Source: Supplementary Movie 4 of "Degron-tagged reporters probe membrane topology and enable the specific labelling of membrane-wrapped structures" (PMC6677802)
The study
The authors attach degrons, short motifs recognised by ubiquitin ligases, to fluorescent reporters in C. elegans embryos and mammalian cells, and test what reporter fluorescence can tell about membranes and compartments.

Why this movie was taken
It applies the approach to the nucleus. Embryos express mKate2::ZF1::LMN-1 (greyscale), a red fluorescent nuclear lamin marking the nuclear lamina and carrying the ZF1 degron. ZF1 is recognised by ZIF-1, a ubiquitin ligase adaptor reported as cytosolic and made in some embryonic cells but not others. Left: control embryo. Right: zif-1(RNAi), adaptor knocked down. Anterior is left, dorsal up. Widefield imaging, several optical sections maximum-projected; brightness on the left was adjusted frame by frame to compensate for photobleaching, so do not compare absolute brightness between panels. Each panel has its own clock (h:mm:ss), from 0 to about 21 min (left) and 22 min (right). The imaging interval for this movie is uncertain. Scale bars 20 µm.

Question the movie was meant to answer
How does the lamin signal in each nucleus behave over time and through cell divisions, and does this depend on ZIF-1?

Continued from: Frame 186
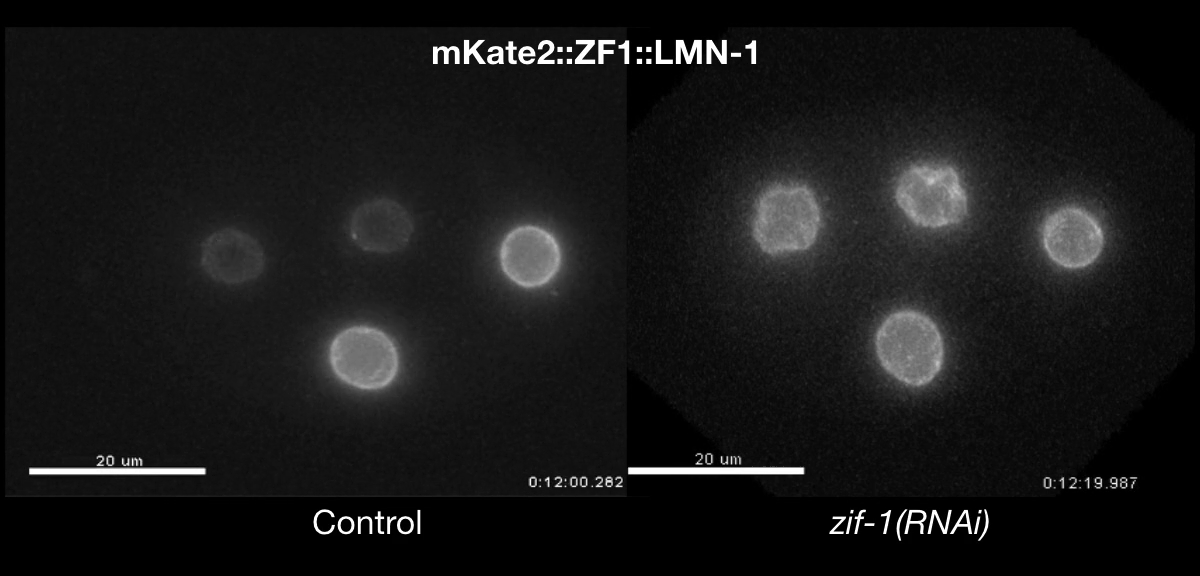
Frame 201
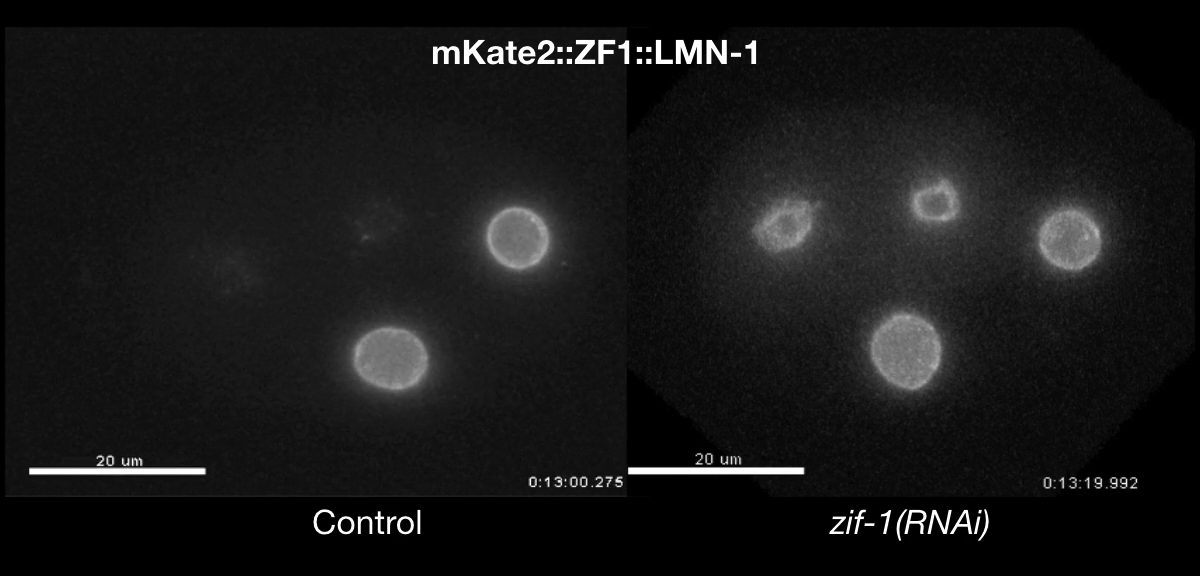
ABa and ABp now dismantle their laminae in both embryos, but they leave far less visible lamin in the control. There, the faint rims tighten by 12:20, break into beads by 12:40 and are nearly gone by 13:00, leaving weak patches and a speck beside ABp. With ZIF-1 depleted, the rims stay bright as the nuclei collapse: ABa becomes star-shaped, then frays by 13:20, while ABp is deeply notched, then shrinks to a small ring. Deflation probably buckles the meshwork, perhaps with microtubules indenting it.

A diffuse haze becomes clearer in the anterior cytoplasm of the zif-1(RNAi) embryo, consistent with released lamin surviving there. The control shows little haze, as expected if ZIF-1 destroys exposed lamin, although its low starting lamin and more advanced disassembly also contribute. The stronger test is whether lamin returns in the AB granddaughters.

EMS and P2 stay closed and bright. Control EMS lengthens again along the anterior-posterior axis, reviving the case for spindle orientation.

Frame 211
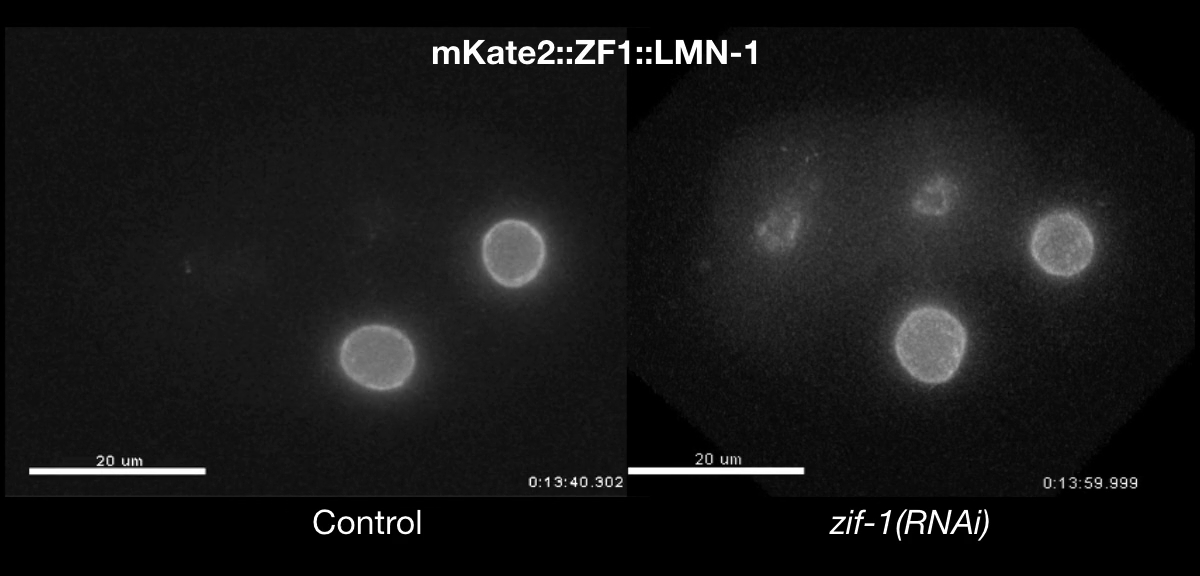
With ZIF-1 depleted, the AB daughters finish breaking down their laminae, and the released lamin appears to survive. ABa's frayed rim and ABp's notched ring open by 13:40, then fade to faint clumps by 14:00. Meanwhile a haze becomes clearer through the anterior and dorsal cytoplasm these cells occupy, with small specks dorsal to ABa that are probably lamina fragments.

The control AB daughters lose almost all of their remaining lamin without gaining a comparable haze, leaving a trace near ABp and a speck on the anterior side of ABa. Both embryos have now largely disassembled these laminae, so mitotic stage explains the difference less well, and ZIF-1-dependent destruction of exposed lamin fits better. The control's low starting lamin still limits the comparison.

EMS and P2 keep closed laminae in both embryos, and the control pair stays bright. In zif-1(RNAi), EMS shifts posteriorly and gains a small crease on its posterior side, possibly from early mitotic microtubule forces, though its nucleus has not clearly shrunk.

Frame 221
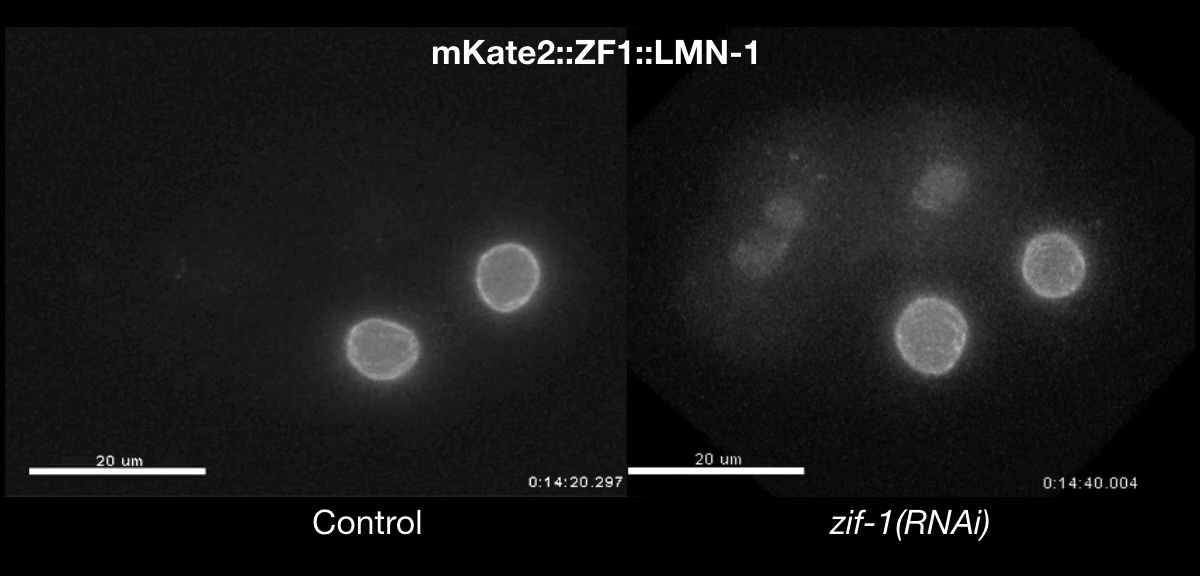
With ZIF-1 depleted, the AB daughters appear to have passed through anaphase, and their surviving lamin is gathering on daughter chromosomes. ABa's clumps stretch into an oblique band by 14:20, then resolve into two soft patches by 14:40, resembling AB's first division. ABp's remnants lose their ring and become one smooth oval, perhaps two daughters overlapping in projection, since these cells normally divide largely left-right. Chromatin is unlabelled, so rims are needed to confirm nuclei.

Control AB lineage cells show only faint specks, with no matching patches, although their laminae broke down slightly earlier. Lateness therefore explains the absence poorly; destruction of exposed lamin by ZIF-1 fits better, though these cells entered mitosis with less lamin.

Control EMS abruptly gains lengthwise creases and flattens slightly at 14:20, with its rim still continuous: probably early mitotic deflation and spindle forces. Its lamin remains bright for now. P2 stays closed in both embryos, moving ventrally, perhaps displaced by ABp's division.

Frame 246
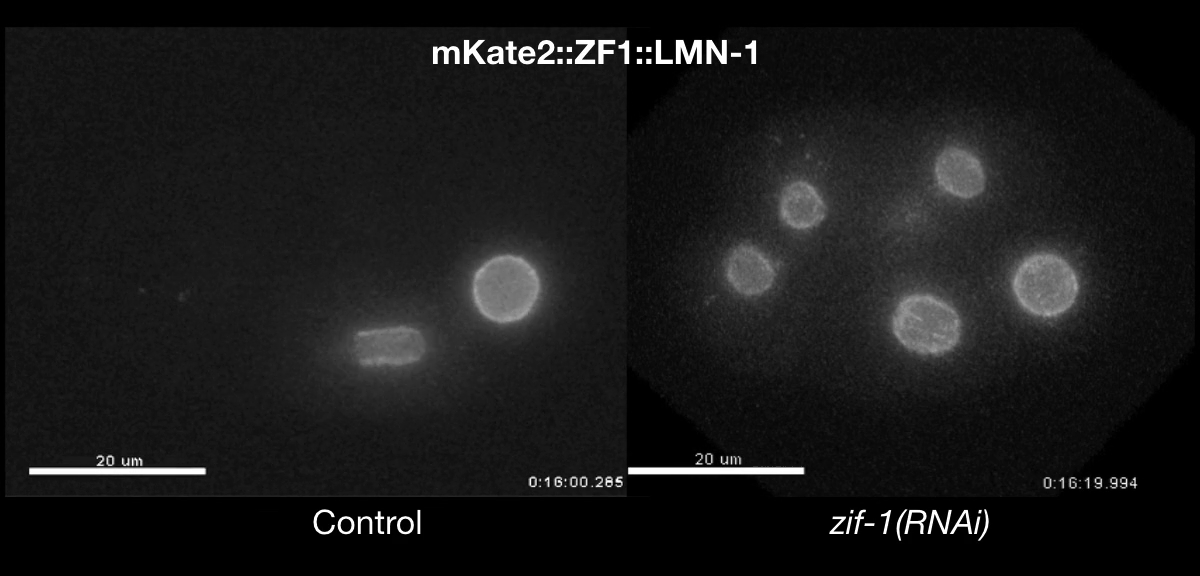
With ZIF-1 depleted, the AB granddaughters rebuild nuclei from surviving lamin. ABa's two patches sharpen into small, round, rimmed nuclei by about 15:40. ABp's oval resolves into one rimmed nucleus and a blurry patch, probably its out-of-focus sister, which supports two overlapping daughters. The anterior haze fades as rims brighten, consistent with recycling of dispersed lamin.

The control AB lineage shows only specks three minutes after breakdown, when lamina should be back. The nuclei themselves probably re-form, but their tagged lamin is essentially gone. This supports ZIF-1-dependent destruction during mitosis, on top of the earlier loss.

EMS now follows. The control nucleus shrinks abruptly at 14:40, flattens along the anterior-posterior axis, and by 16:00 opens at both ends, leaving parallel side walls as P1 did. Spindle poles probably penetrate those ends, so this lamin is only now fully exposed. The zif-1(RNAi) EMS creases and changes its long axis from dorsal-ventral to oblique anterior-posterior, perhaps through spindle rotation. Both P2 laminae remain closed.

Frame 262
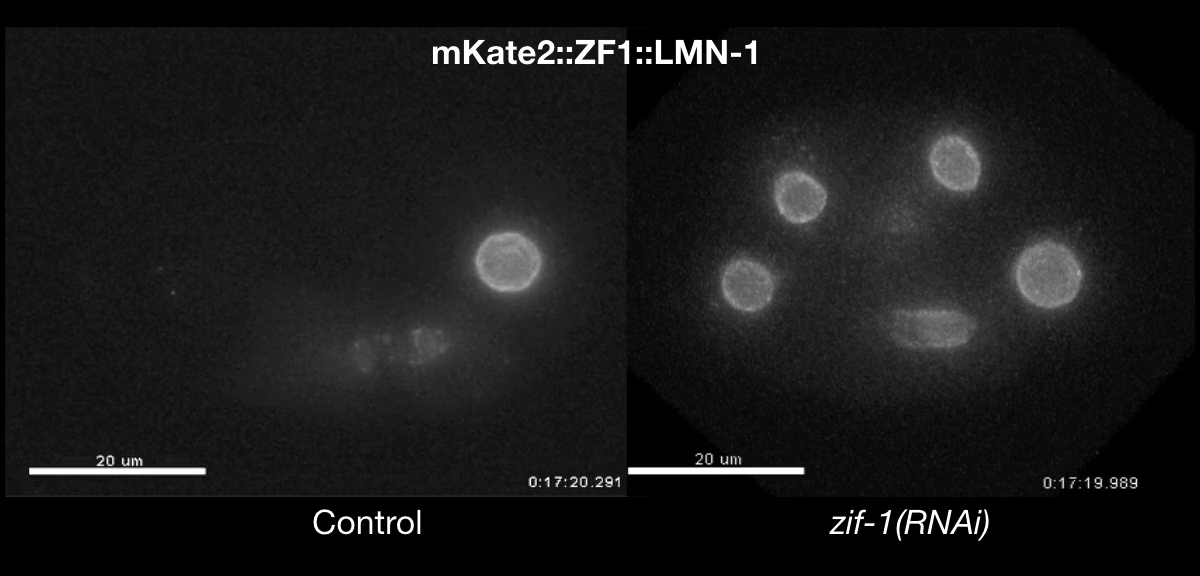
EMS now opens its lamina to the cytoplasm in both embryos, with the control ahead. There, the parallel side walls narrow and thin by 16:20, break into beads by 16:40, and separate into two weak clusters along the anterior-posterior axis by 17:20. As in P1, these may be lamin gathering on daughter chromosomes, here future MS and E, or undissolved remnants. A haze spreads through the ventral cytoplasm, so some released lamin survives for now, unlike in the control AB daughters. EMS entered mitosis with more lamin; ZIF-1 may also have acted in it for less time. Rims must form to show recovery.

With ZIF-1 depleted, EMS completes its turn to the anterior-posterior axis by 16:40, then flattens and dims as its end walls fade. The AB granddaughter nuclei swell behind continuous rims, while the control AB lineage still shows only specks.

Control P2 flattens slightly and gains a curved crease at 17:20, perhaps early mitotic deflation, but its lamina stays closed and bright.

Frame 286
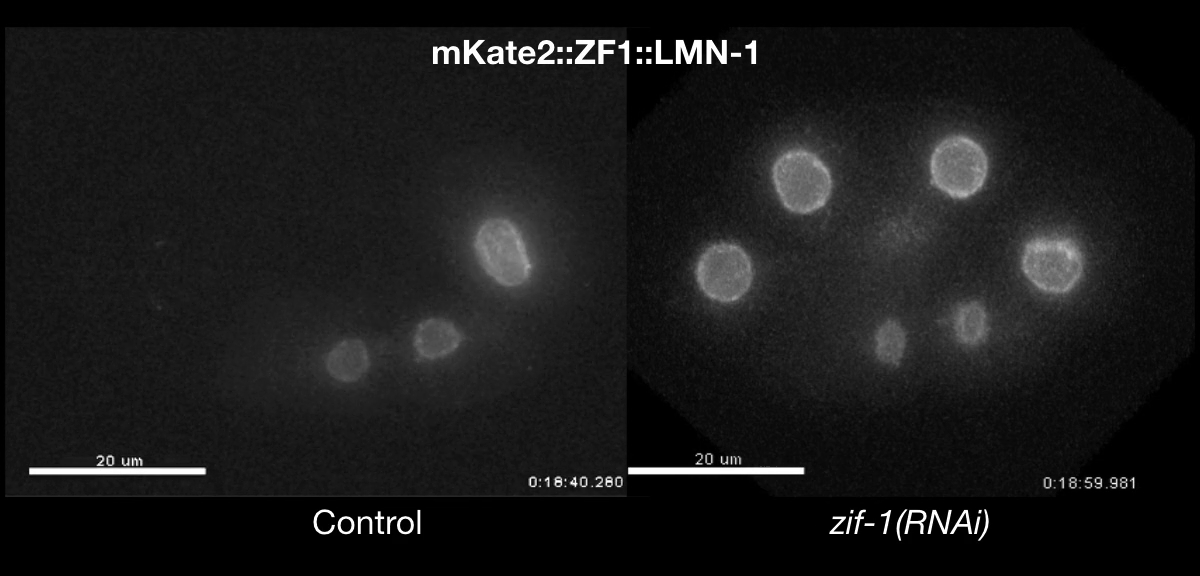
EMS's daughters, MS and E, rebuild their laminae in both embryos, so this lineage recovers lamin where the control AB lineage did not. In the control, the two weak clusters compact from 17:40 and become small rimmed nuclei by 18:20, confirming that lamin was gathering on daughter chromosomes. Both remain much dimmer than P2, consistent with partial ZIF-1-dependent loss in EMS. However, the zif-1(RNAi) pair, at an earlier stage, is also dimmer than its neighbours. There, EMS's flattened lamina breaks into unequal clumps by 17:40, which become plates across the division axis by 18:20 and rounder by 19:00. E's rim is clearer than MS's in both embryos, so that asymmetry need not involve ZIF-1.

P2 is probably entering mitosis. Control P2 flattens at 17:40, then stretches obliquely with lengthwise folds by 18:40; zif-1(RNAi) P2 creases by 18:40. Both laminae remain continuous and bright.

The zif-1(RNAi) AB granddaughter nuclei keep swelling, while the control AB lineage still lacks rims.

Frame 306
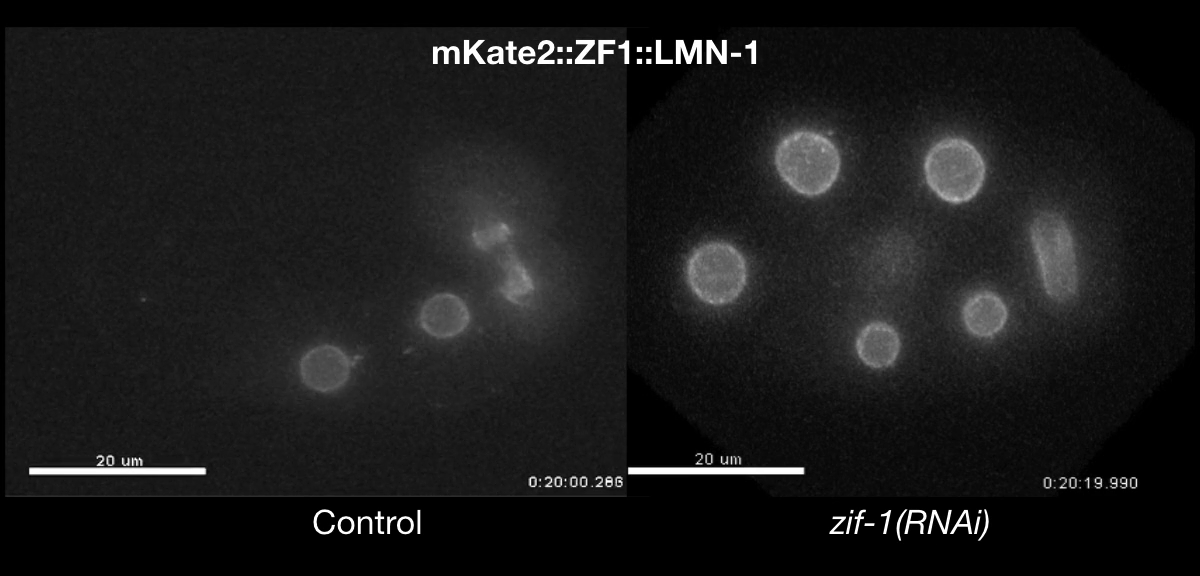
P2, the germline-lineage cell, now exposes its lamin to the cytoplasm in both embryos, with the control ahead. The control P2 lamina narrows into parallel side walls by 19:20, pinches at mid-length by 19:40, and separates into two irregular clusters by 20:00. As in P1 and EMS, these are probably lamin moving with or gathering on daughter chromosomes, here future C and P3. Haze spreads through the surrounding cytoplasm, so much released lamin survives so far, consistent with the low ZIF-1 activity reported in germline cells. The zif-1(RNAi) P2 lengthens from 19:40 and becomes a dimming rod by 20:20.

MS and E finish closing their laminae. Control nuclei become smooth and round by 19:40, with small fragments left between them. In zif-1(RNAi), the plates round up by 19:40, and their rims then brighten toward those of the AB granddaughters. Their earlier dimness was therefore partly incomplete reassembly, and the MS–E difference has largely gone. The control AB lineage still shows no rims.

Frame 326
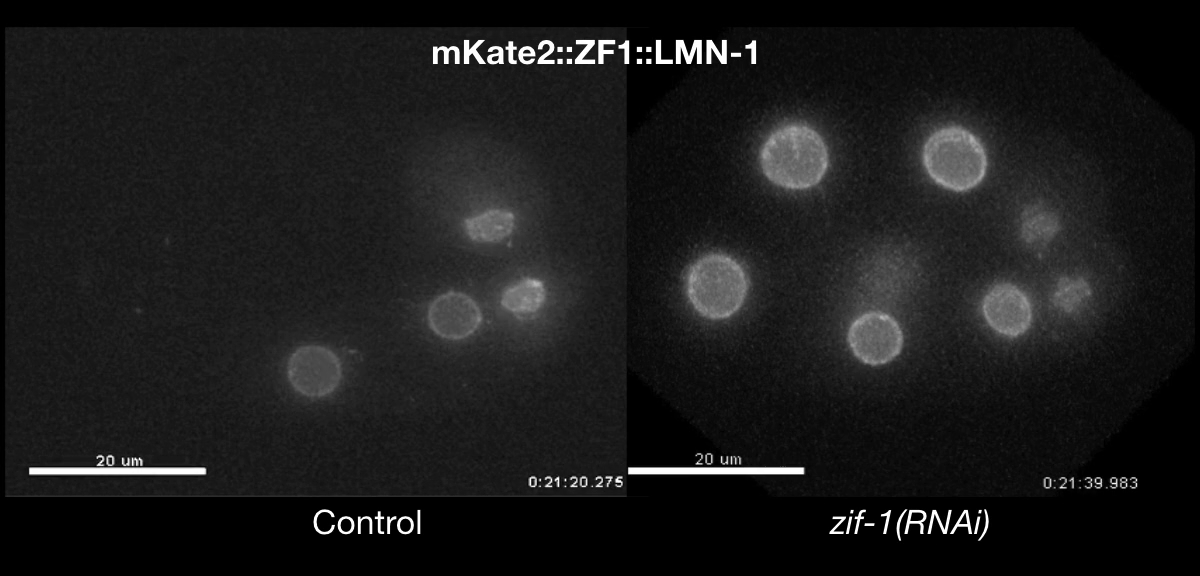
The germline-lineage cell P2 completes its nuclear division in both embryos, and in the control its daughters recover abundant lamin. The control clusters flatten into plates by 20:40. The strand between them is lost by 21:00, and by 21:20 they are small, creased, rimmed nuclei, probably C dorsally and P3 beside E. Both outshine MS and E. Compact packing exaggerates this, but such recovery after full breakdown fits low ZIF-1 activity in P2; other work finds ZIF-1 translation repressed in the germline lineage (PMC6288838). C is somatic, so its bright lamin probably reflects inheritance from P2, made before much adaptor could act.

With ZIF-1 depleted, P2's rod pinches at mid-length by 21:00 and parts into two faint, rimless patches by 21:40, an earlier stage of reassembly. MS and E swell behind closed rims in both embryos, while the control AB lineage stays without rims. Loss is therefore near-complete in AB descendants, probably partial in EMS daughters, and not detectable in P2's, which are still assembling. The persistent AB granddaughter laminae after zif-1(RNAi) indicate that AB's loss requires ZIF-1.

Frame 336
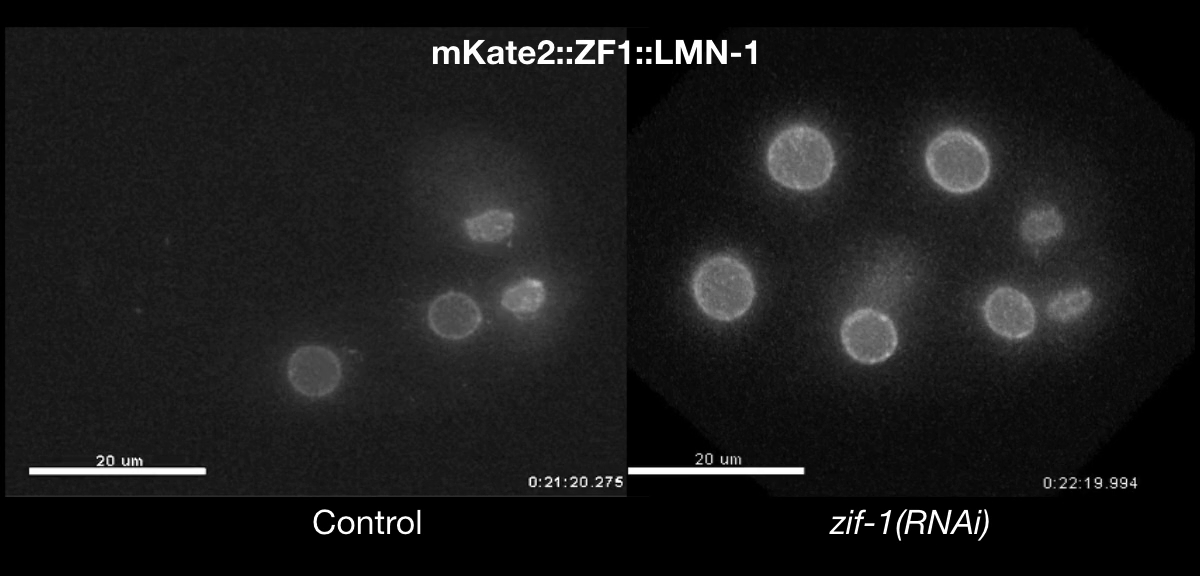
With ZIF-1 depleted, P2's daughters begin rebuilding their laminae, the last recovery in this record. The two loose patches tighten by 22:00. By 22:20 C is a compact, grainy body, while P3 beside E is a flattened, textured oval with firmer edges, though neither has a clear, smooth rim. Lamin dispersed by P2's breakdown is probably being recruited onto the daughter chromosomes, with nuclear import following.

The control recording has ended and its image is held at 21:20, so its unchanged nuclei are not evidence of stability. Still, its P2 daughters, at a roughly similar or slightly later stage, outshine MS and E, whereas the zif-1(RNAi) pair is dimmer than MS and E. Because this order reverses without ZIF-1, partial destruction in control EMS becomes more likely, although reassembly stage still matters.

The visible AB granddaughters, MS and E keep closed laminae with ZIF-1 depleted; E becomes slightly oval. The haze dorsal to MS persists, still best explained as the out-of-focus fourth AB granddaughter.

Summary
LMN-1 forms a meshwork inside the nuclear envelope. At mitosis it disassembles, and surviving lamin is recruited to daughter chromosomes. ZIF-1 can mark ZF1-tagged lamin for proteasomal destruction once the two meet.

AB and then P1 broke down their laminae (about 0:40–3:20) and rebuilt them in both embryos, giving four rimmed nuclei by about 6:00. Control AB daughters were already dimmer than EMS and P2, and their summed signal fell slowly from about 8:00. They began shrinking at about 11:20 and broke down by 13:00–13:40; no rims returned by 21:20. With ZIF-1 depleted, AB daughters held a nearly constant signal until they deflated, released a haze at about 14:00 and rebuilt granddaughter laminae by about 16:20.

EMS broke down at 16:00–17:20 in the control, slightly later in zif-1(RNAi), and MS and E re-formed in both, dim in the control. P2 followed at about 19:20–20:20. Control C and P3 recovered bright laminae by 21:20; zif-1(RNAi) counterparts were still assembling at 22:20.

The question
Lamin disperses and returns at each division unless the cell destroys it first. In the control, AB descendants lose nearly all tagged lamin, EMS daughters probably lose part, and P2 daughters show no clear loss. Comparing 12:00 and 16:00 in the control with 12:20 and 16:20 in zif-1(RNAi) shows that the AB loss depends on ZIF-1; the last frames show it persists. At matched nuclear size during deflation, control AB rims (12:40) keep about two fifths of their earlier brightness, while zif-1(RNAi) rims (13:00) keep nearly all. About 2:40 after its rim forms, MS holds about a fifth of EMS's former signal in the control and two fifths with ZIF-1 depleted.

The movie answers this clearly for AB, but only partly for EMS and P2, where reassembly stage confounds brightness. It partly supports shielding by a closed envelope, because control AB daughters also lost some signal before breakdown. It shows one embryo per condition and has no chromatin, cytosol or ZIF-1 marker.

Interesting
First, control AB nuclei lost about a fifth of their summed signal between 8:00 and 11:00 with rims closed, while the zif-1(RNAi) pair lost only a few per cent. Their fading relative to EMS and P2 is not itself evidence, because it occurs in both embryos as EMS and P2 keep filling. ZIF-1 might destroy lamin before import, with slow turnover draining the nucleus, or reach some inside. In the study's histone movie, ZF1-tagged histone also fades from AB nuclei at this stage while untagged histone does not. I am moderately sure of the loss, unsure of the route. Photoconverting assembled lamin and tagging ZIF-1 would separate these.

Second, laminae came apart as either scalloped rims or parallel side walls. This is not a lineage rule: zif-1(RNAi) AB opened into side walls at 0:40, and control EMS was angular at 14:40–15:00 before showing walls at 16:00. Stage and viewing angle along the spindle probably explain it, with ends facing the poles opening first. Imaging tubulin and envelope markers in three dimensions, with mild microtubule disruption, would test it.

Third, specks remained in the control AB region after its rims vanished (16:00, 21:20). They may be insoluble or membrane-enclosed lamin that escapes ZIF-1; debris or autofluorescence is possible, so confidence is low. Membrane co-labelling, untagged embryos and electron microscopy could decide.

